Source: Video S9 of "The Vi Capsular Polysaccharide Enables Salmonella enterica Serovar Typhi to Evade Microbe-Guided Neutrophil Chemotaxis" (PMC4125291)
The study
The authors hold single human or mouse neutrophils on a micropipette, bring bacteria close to them in medium containing serum, and test what the bacterial Vi capsule and the serum complement system do to the neutrophil's response.

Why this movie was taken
It is one of a set varying the source of neutrophil and serum to test complement component 3 (C3). Here both come from C3-deficient mice (C57BL/6 background). The bacteria are the non-capsulated S. Typhi ΔtviB-vexE mutant, clumped with anti-O9 serum and picked up on a second micropipette. Single panel, transmitted light, no fluorescent marker. In the first frame the bacterial clump is at the left pipette and the round neutrophil at the right one. Printed clock: 18:10:35 to 18:25:31, about 15 min over 298 frames (about 3 s apart on average); a reading in cm H2O is also printed. No scale bar; the methods give pipette inner diameters of 2–3 µm.

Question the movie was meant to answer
How, if at all, does a neutrophil respond to nearby non-capsulated bacteria when neither cell donor nor serum donor has C3?

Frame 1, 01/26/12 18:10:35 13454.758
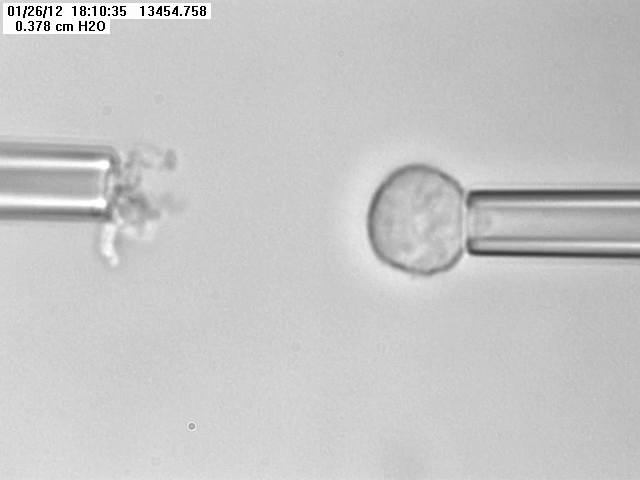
The neutrophil is at rest and is being asked whether it can sense bacteria at a distance without C3. Normally, a neutrophil reads diffusing attractants through G-protein-coupled receptors, and a steeper signal on one side drives actin assembly there, pushing out a pseudopod toward the source. One such attractant is C5a. In serum, complement activated on a bacterial surface deposits C3b, which helps form the convertase that cuts C5 and releases C5a. This Salmonella mutant lacks the Vi capsule, so its O-antigen is exposed and should readily trigger complement. Here neither cell donor nor serum donor supplies C3, so that route should be largely blocked. Formyl peptides shed by the bacteria, or C5 cleavage by other proteases, could still act, and the anti-O9 antibody on the clump might engage Fc receptors after contact.

The bacteria form a ragged clump on their pipette, roughly two cell diameters from the neutrophil, so any response now would have to be to something soluble. The neutrophil is nearly spherical with a smooth edge and no protrusion facing the clump, as expected of a passive cell whose cortical tension rounds it up. Gentle suction holds it at the pipette mouth without drawing much of it inside.

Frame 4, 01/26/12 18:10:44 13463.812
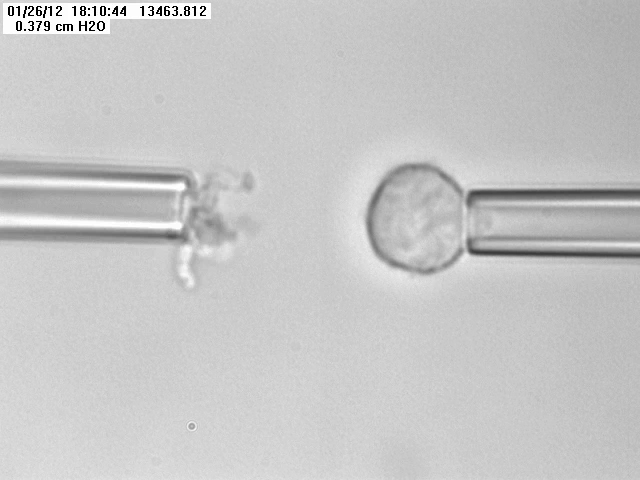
The neutrophil stays passive while the operator brings the bacteria nearer, which should steepen any gradient of soluble attractant across it. The nearest bacteria now sit only a little over one cell diameter away, down from about two, yet the cell remains round and smooth, with no bulge toward them and no clear change in the portion held at its pipette.

Over a gap of several micrometres, formyl peptides or a small protein such as C5a would diffuse across in about a second or less. Receptor signalling and actin assembly strong enough to deform the cortex usually take longer, often tens of seconds, so nine seconds of quiet cannot yet show that the cell senses nothing.

The clump travels as one piece and keeps its branched arrangement, consistent with anti-O9 antibody cross-linking the exposed O-antigen of neighbouring bacteria. Its altered contrast along the way is only refocusing.

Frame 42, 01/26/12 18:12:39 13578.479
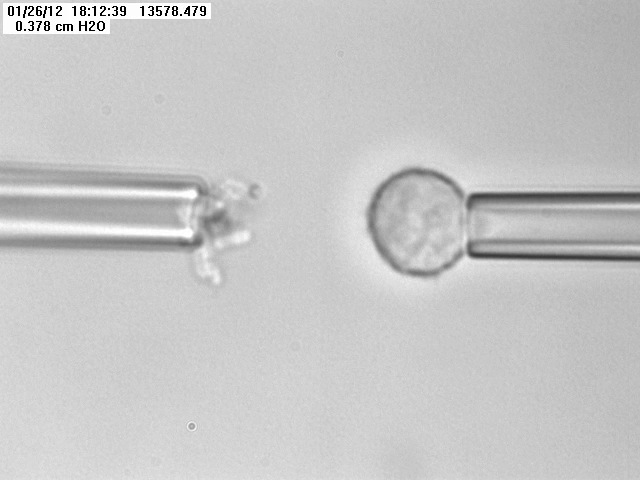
The neutrophil sends no pseudopod toward the clump through nearly two minutes with the bacteria about one cell diameter away, and its outline stays round and smooth. Its cortex is not entirely still, however. The tongue held in its pipette lengthens by roughly a tenth of a cell diameter by about 18:11:50, then draws back to slightly less than its starting length by 18:12:39, while the printed suction stays near 0.38 cm H2O. A slow relaxation and tightening of cortical tension could do this, as could a small unrecorded change in suction or seating. Neither points toward the bacteria.

This wait is more informative than the earlier nine seconds, because it exceeds the tens of seconds a chemotactic protrusion often needs. It fits little C5a being made without C3, and suggests that any formyl peptides arriving are too dilute to polarise the cell. The movie has not yet shown that this neutrophil can respond, however. Its granular interior keeps changing texture, which could be organelle movement in a living cell or slight rotation or refocusing.

The bacterial clump holds together as its base settles slightly into its pipette mouth, probably through suction, with its outer chains tilting.

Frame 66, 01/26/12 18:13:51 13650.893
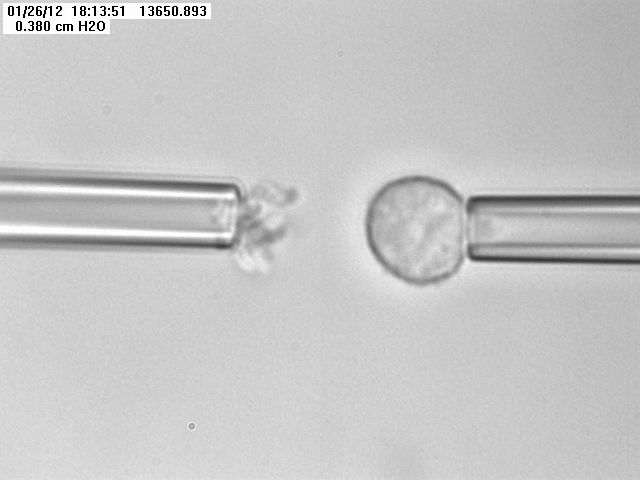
The neutrophil still makes no directed response, even as the operator shortens the distance any soluble signal must travel. The bacteria stay about one cell diameter away until roughly 18:13:27, then are brought in over the next 24 seconds to about two-thirds of a diameter. This should raise the attractant concentration and steepen its gradient at the facing side, but no pseudopod forms there.

The cell's outline is now slightly less circular, with a flatter lower flank, and its body sits a little differently on the pipette. With no local bulge toward the bacteria, this is probably slight rolling or weak, unpolarised cortical activity rather than chemotaxis. The tongue in the pipette lengthens again by about a tenth of a cell diameter by 18:13:00 to 18:13:27, before the bacteria are moved, and is partly drawn back by 18:13:51 at near-constant pressure. This second slow cycle fits a resting fluctuation in cortical tension, though small changes in suction or seating remain possible.

More than three minutes near the bacteria without a protrusion strengthens the case for little C5a without C3, but the closest position has been tested only for seconds. The clump stays cohesive while its outer chains reorient.

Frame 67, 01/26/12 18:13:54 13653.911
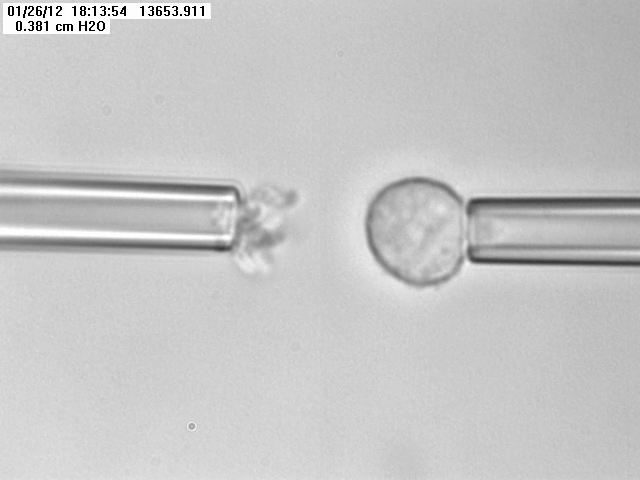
The neutrophil remains quiescent over these three seconds, with no pseudopod toward the bacteria and no measurable lengthening of the tongue in its pipette. Cell, clump and both pipettes shift together very slightly, so the gap stays at about two-thirds of a cell diameter and the attractant gradient should be essentially unchanged. That shared shift is mechanical rather than cell movement.

The slightly uneven outline, with its flatter lower flank, persists without growing or turning toward the clump, so it still gives no evidence of chemotactic polarity. Small changes in the granular interior are too slight to separate organelle movement from refocusing. Three seconds is shorter than a neutrophil usually needs to turn receptor signalling into a visible protrusion, so this interval adds almost nothing to the case for or against sensing without C3. The closer position still needs tens of seconds of observation.

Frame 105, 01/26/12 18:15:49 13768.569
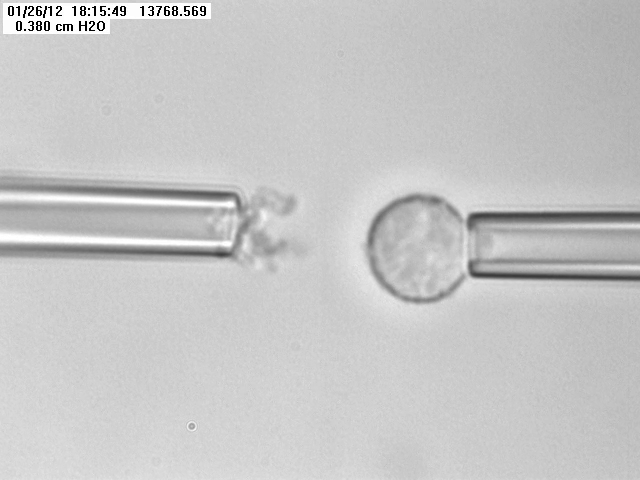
The neutrophil stays passive through nearly two minutes at the closer distance, so the wait that was still missing is now largely filled. The gap to the bacteria holds at about two-thirds of a cell diameter, yet no pseudopod forms on the facing side. The flatter lower flank has instead rounded out, supporting the reading of rolling or weak, unpolarised cortical activity over early chemotactic polarity.

The tongue held in the pipette lengthens slightly by about 18:14:12, then shortens gradually to less than its starting length, while the printed pressure stays near 0.38 cm H2O. The cortex may have tightened a little and pulled the tongue back, but a small unrecorded change in suction or in the cell's seating could do the same. Neither direction points toward the bacteria.

This fits too little C5a without C3, and too few formyl peptides to polarise the cell. The cell's own competence to respond remains untested.

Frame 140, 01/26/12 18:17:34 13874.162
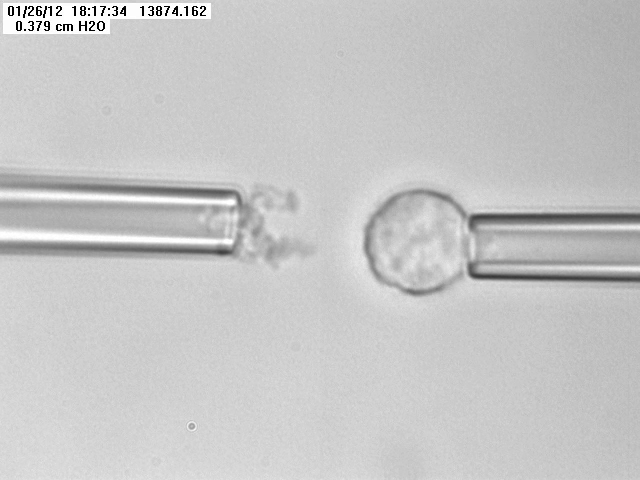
The neutrophil's cortex becomes mildly active, but the activity does not organise into a pseudopod toward the bacteria. A fine point rises on the facing side from about 18:16:16, draws the free end into a shallow corner, and is lost by about 18:16:50. The lower flank flattens from about 18:16:37 and is dented inward by 18:16:58, by roughly a twentieth of a cell diameter at its deepest. The dent lasts until about 18:17:16, and by 18:17:34 the flank has rounded again, leaving only small scallops. These shifting bumps and dents probably reflect local, short-lived actin assembly and contraction. Rolling could relocate them, but it would not readily explain their changing shapes, so the earlier flattened flank now looks more like weak cortical activity than rolling alone.

The brief facing point could be a weak response to attractant, but it neither grows into a protrusion nor persists, and most of the later deformation lies off to one side. The tongue in the pipette stays short at steady pressure. A bacterial strand has tilted closer, leaving roughly half a cell diameter. The cell is therefore not inert, though directed sensing without C3 remains undemonstrated.

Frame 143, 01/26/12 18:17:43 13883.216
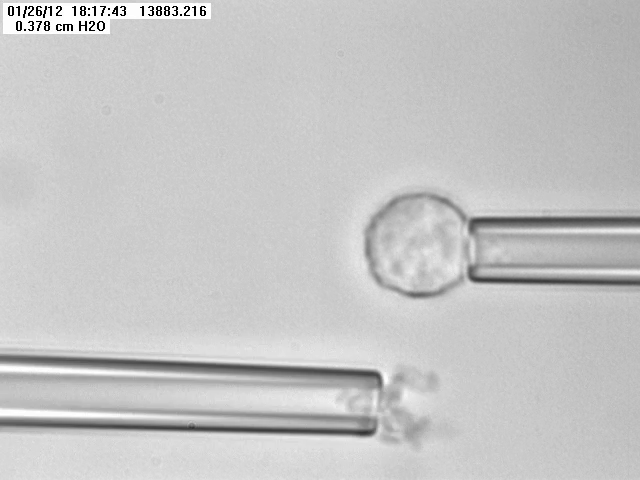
The neutrophil now faces a source of attractant from a new direction, because the operator carries the bacteria from opposite its pipette to beside its lower flank. The clump drops away within about six seconds, then advances beneath the cell by 18:17:43, ending about two-thirds of a diameter from its edge. Any soluble gradient should swing by roughly a right angle and re-form within seconds, although the moving pipette may briefly stir it.

The cell shows no directed response yet. It stays round, the small scallops on its lower flank persist only as slight unevenness, and the tongue in its pipette stays short at steady pressure. A few seconds is too short to expect a pseudopod.

This flank was already dented and bumpy before the bacteria arrived, so weak activity there alone would not show sensing. A sustained protrusion toward the clump would be more telling. The clump stays intact despite rapid transport, consistent with firm antibody cross-linking.

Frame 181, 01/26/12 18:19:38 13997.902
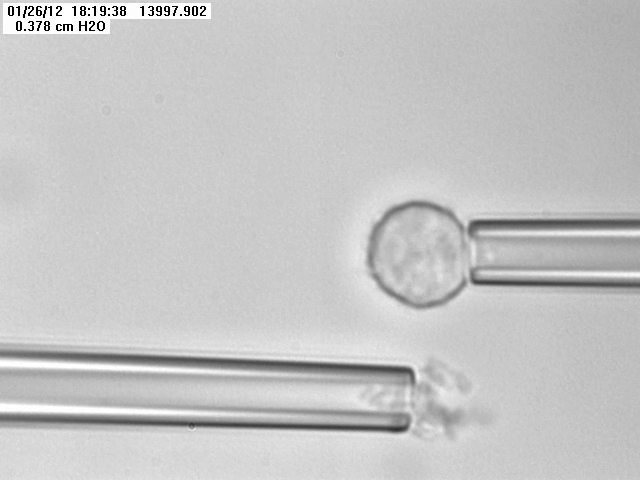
The neutrophil stays unpolarised through almost two minutes with the bacteria beneath its lower flank, long enough for a gradient from this new direction to have drawn out a pseudopod. The operator brings the clump further under the cell by 18:18:02, and the cell's pipette then shifts slightly toward it, narrowing the gap from about two-thirds to half a diameter. No sustained protrusion follows.

The cortex does remain mildly active. The flank between the cell's free end and the bacteria flattens, most clearly around 18:18:41, and the opposite side looks slightly uneven. The outline then rounds up again by 18:18:59, leaving only a blunt lower edge. Such reversible changes on both sides suggest weak, scattered actin assembly and contraction rather than one stable front, although slight rolling may contribute.

The tongue in the pipette stays short at steady pressure. Repeating the test from a second direction strengthens the case that too little C5a or other attractant reaches this cell without C3, but its ability to respond is still unproven.

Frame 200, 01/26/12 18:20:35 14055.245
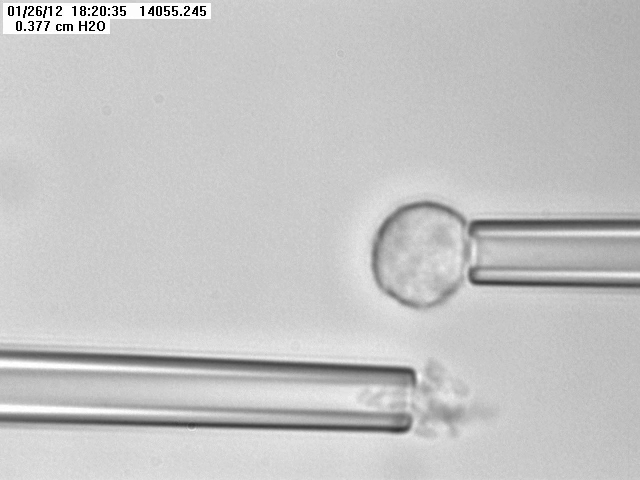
The neutrophil's cortex stays mildly active on the side near the bacteria but still does not build a pseudopod. Its lower flank flattens into facets by about 18:20:08, with a small corner toward the cell's free end at 18:20:17. By 18:20:26 the flattening leaves a blunt point at the bottom, roughly facing the clump, which is still there nine seconds later. That point does not advance: the gap remains about half a cell diameter. The changing facets suggest local actin assembly and contraction, perhaps with slight rolling.

This activity now recurs on the flank nearest the bacteria, so a weak, subthreshold response to residual attractant, such as formyl peptides, cannot be excluded. The same flank was uneven before the clump was moved there, however, which favours spontaneous cortical activity.

The cell's free end draws slightly toward its pipette at steady pressure, without a clearly longer tongue, so this is probably a small shape change or reseating.

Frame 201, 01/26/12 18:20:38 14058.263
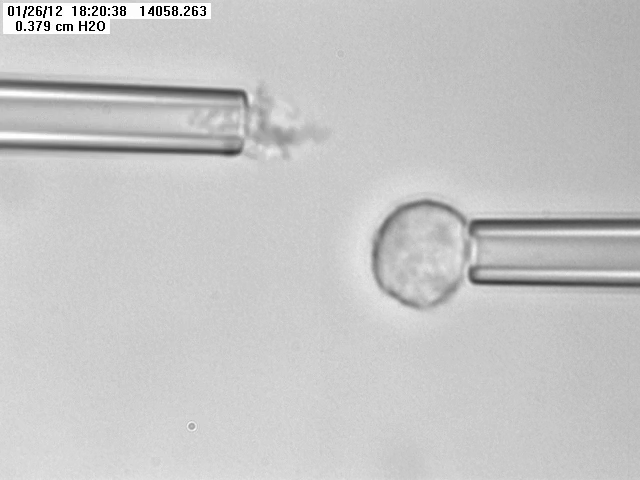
The neutrophil has not yet reacted as the operator sweeps the bacteria from beneath its lower flank to beyond the opposite shoulder of its free end, in about three seconds. The clump now lies roughly one cell diameter away instead of half, so any attractant gradient should weaken and swing by well over a right angle once the fluid stirred by the pipette settles.

The cell keeps its faceted lower flank and blunt lower point, its newly facing shoulder stays smooth, and the tongue in its pipette is unchanged at steady pressure. Three seconds is too short to expect actin to reorganise, so the persisting point does not separate spontaneous cortical activity from a weak response. The relocation does set up a useful control: if residual attractant sustained that point, it should fade over tens of seconds and activity should appear on the new facing side, whereas continued lower-flank activity would favour a spontaneous origin.

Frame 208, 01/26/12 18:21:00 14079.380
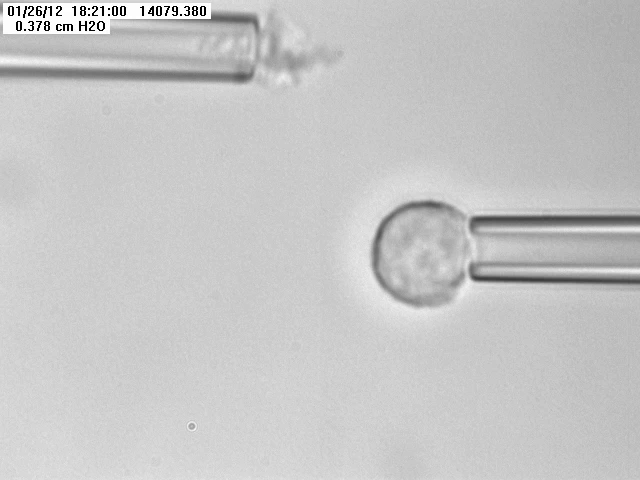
The neutrophil relaxes back toward a sphere after the bacteria leave its lower flank, and still sends no pseudopod toward their new position. The operator carries the clump to beside the opposite flank by 18:20:41 and holds it about one cell diameter away for roughly 16 seconds. By 18:21:00 it has been pulled back beyond the free end, about one and a half diameters away.

The blunt lower point softens gradually over this time, leaving a smooth contour with slight roughness near the pipette mouth. Local actin has probably disassembled, letting cortical tension round the cell up, although slight rolling could contribute.

This fading fits the loss of a weak attractant signal, but no activity appears on the newly facing flank, and similar facets faded earlier with the bacteria still close. Spontaneous cortical activity therefore remains the better explanation, though the greater distance and short wait make this a weak control. The tongue in the pipette is essentially unchanged at steady pressure.

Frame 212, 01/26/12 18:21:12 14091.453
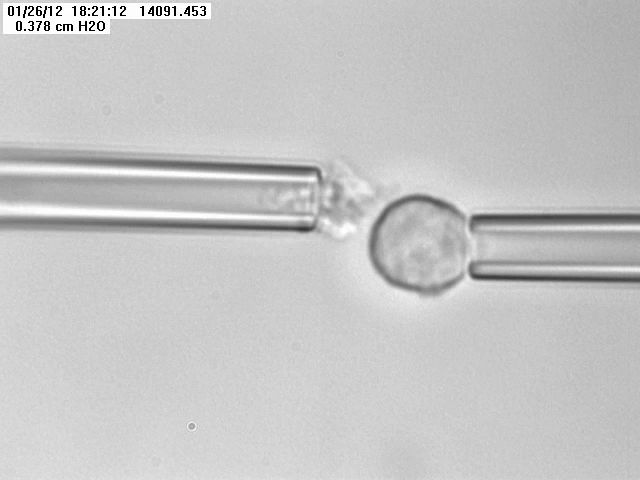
The neutrophil now has the bacteria close to its free-end shoulder, the nearest approach so far, but has not yet sent a pseudopod toward them. The operator advances the clump to just under one cell diameter by 18:21:03, pauses, then brings it to about 0.4 of a diameter by 18:21:09 and about one-seventh by 18:21:12. The outermost strand now lies just short of the membrane. This position should deliver any attractant at its steepest. If the bacteria touch the cell, anti-O9 on the clump could also engage Fc receptors, a route that does not need C3, but the frames do not yet show contact.

The cell does change shape. Its lower flank draws up and flattens progressively, leaving a faceted outline and a small bump on the side away from the bacteria, while the whole body shifts slightly toward the clump's side of the pipette mouth. This begins before the close approach and at steady pressure, so renewed spontaneous cortical contraction with some rolling or reseating is the likelier cause. Only a few seconds have passed at this range, too few to judge a response.

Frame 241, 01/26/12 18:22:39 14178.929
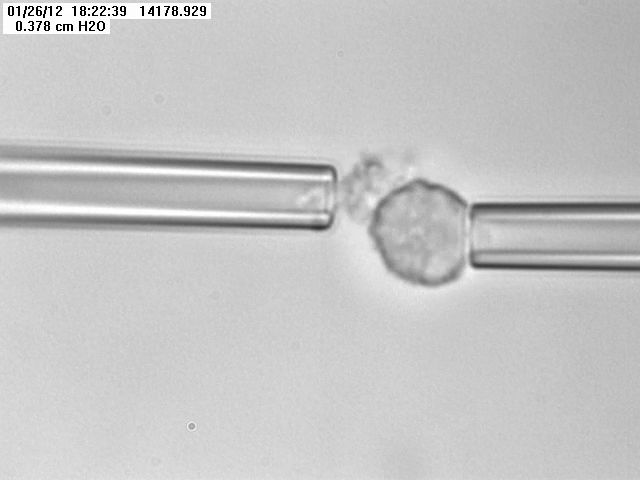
The neutrophil is now pressed against, or immediately beside, the bacteria, so the test has shifted from sensing at a distance to responding at contact. By 18:21:27 the operator has brought cell and clump together, with bacteria lying along the free-end shoulder. Over the next minute that shoulder flattens between two blunt corners, one near the overlying bacteria and one at the free end, and by 18:22:39 the outline is more scalloped. No pseudopod or phagocytic cup is visible.

The facing facet could reflect local actin remodelling as Fc receptors bind anti-O9, which would not need C3, but gentle compression by the clump or the cell's earlier spontaneous cortical activity would look similar. Clump and cell may also overlap at different depths, so adhesion is unproven.

Between 18:22:24 and 18:22:39 most bacteria leave their pipette mouth while staying beside the cell. The operator probably eased the suction or pushed them out to hand them over, since the cell shows no sign of pulling. The tongue stays short at steady pressure.

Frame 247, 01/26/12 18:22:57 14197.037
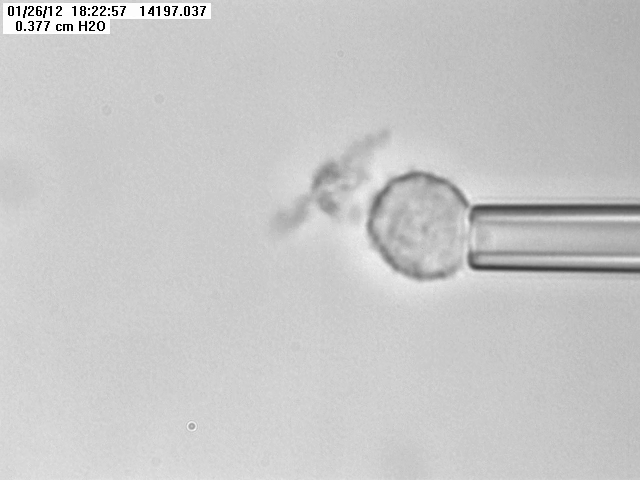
The neutrophil shows no capture of the bacteria once they are free, although more than a minute at apparent contact has passed. The operator withdraws the empty pipette by 18:22:42, leaving the whole clump against the free-end shoulder. The clump then swings and eases outward, and by 18:22:54 to 18:22:57 a narrow gap separates most of it from the cell in the plane of focus. Its contrast reverses and blurs as it changes depth, so it may be drifting or sinking passively, or pivoting on an attachment above or below the cell's equator.

The cell sends out no pseudopod or cup to follow it. The flattened shoulder rounds out as the clump moves off it, which favours gentle compression over Fc-driven remodelling, though the fine scallops persist as weak cortical activity.

Without C3 the bacteria should carry no iC3b for the adhesion receptor CR3. Whether anti-O9 holds any of them through Fc receptors cannot be judged from this view.

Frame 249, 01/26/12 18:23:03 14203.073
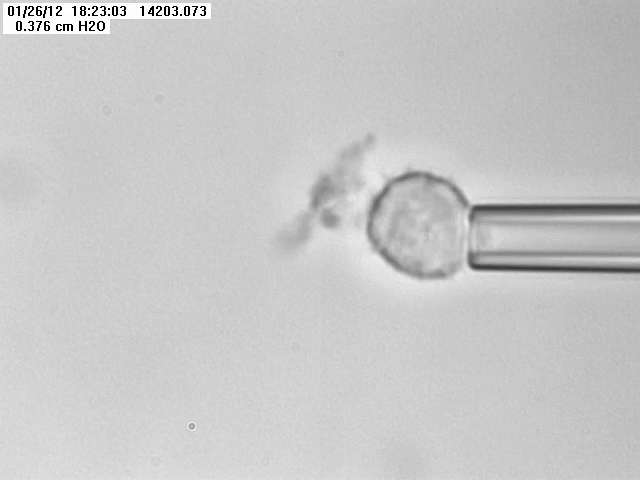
The neutrophil still makes no visible pseudopod or phagocytic cup, but it may not have lost the bacteria completely. At 18:23:00 the operator focuses on the clump's plane, where individual bacteria become sharp and the nearest ones reach the cell's blurred free-end edge. The clump therefore lies above or below the cell's equator, and the gap seen at the equator does not rule out contact. Touch, loose tethering and mere overlap cannot be told apart here.

Back at the equator by 18:23:03, the clump has swung slightly steeper without moving clearly farther off, which passive drift or pivoting on a weak attachment could explain.

The cell's surface remains rough, with a few tiny points on the shoulder and upper side and a flatter lower flank. These are probably small actin-supported ruffles or folds, and being scattered they show no polarity toward the bacteria. The tongue stays short at steady pressure.

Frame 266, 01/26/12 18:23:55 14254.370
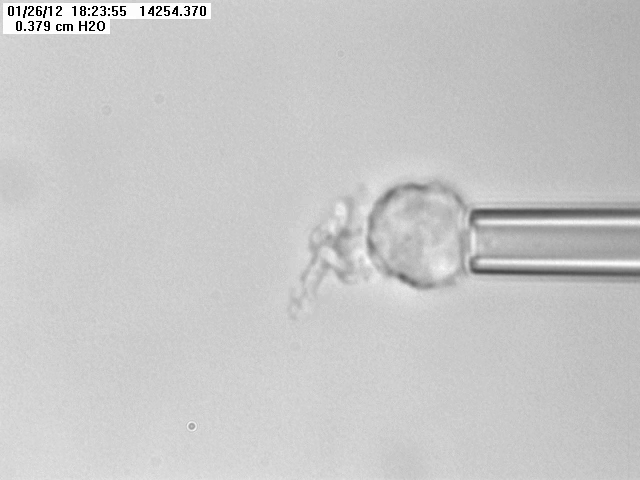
The neutrophil and the bacteria turn together, which is the first sign in the movie that they may be attached. From 18:23:03 to about 18:23:40 the folds and dark patches on the cell's outline travel round by roughly 25 to 30 degrees, from the upper side past the free end toward the lower flank. The clump swings the same way, at the same time and by a similar or slightly larger angle, until it faces the free end. Its nearest strands reach the cell's edge in projection by 18:23:46, and both then stay almost still until 18:23:55.

Bacteria held to the surface, perhaps by anti-O9 bound to Fc receptors, would ride round with a rolling cell in this way. Local flow or a small movement of the holding pipette could also turn both at once, and the clump's changing focus leaves contact at the equator unproven. The roll need not be work done by the neutrophil.

The neutrophil still builds no pseudopod or phagocytic cup. Its outline stays round but finely scalloped, with shallow dents on the flanks as well as near the bacteria, which suggests continuing weak, scattered cortical activity. Even if Fc receptors are engaged, they have not produced visible uptake without C3-derived opsonins in nearly another minute.

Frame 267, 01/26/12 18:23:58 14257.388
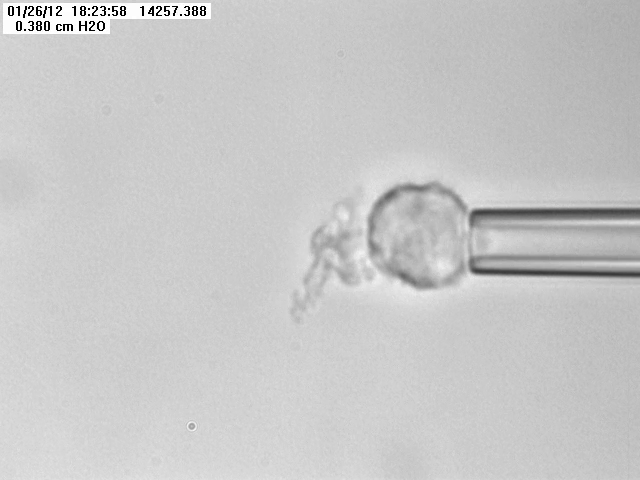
The neutrophil does not visibly respond over these three seconds: it stays round and finely scalloped, with no pseudopod or phagocytic cup forming against the bacteria beside its free end. The small bump and dent on its upper side look crisper, but a slight focus change, which also alters the pipette walls, can account for this, so it is not evidence of new actin assembly. For the same reason, the altered look just inside the pipette mouth cannot be read as the tongue lengthening, and suction is essentially constant.

The bacterial clump keeps its position and overall arrangement, with its lower strand tilting only slightly. That fits either a loose attachment or slow passive settling, and does not separate them. The interval is too short to add much about Fc-receptor engagement or the lack of uptake without C3.

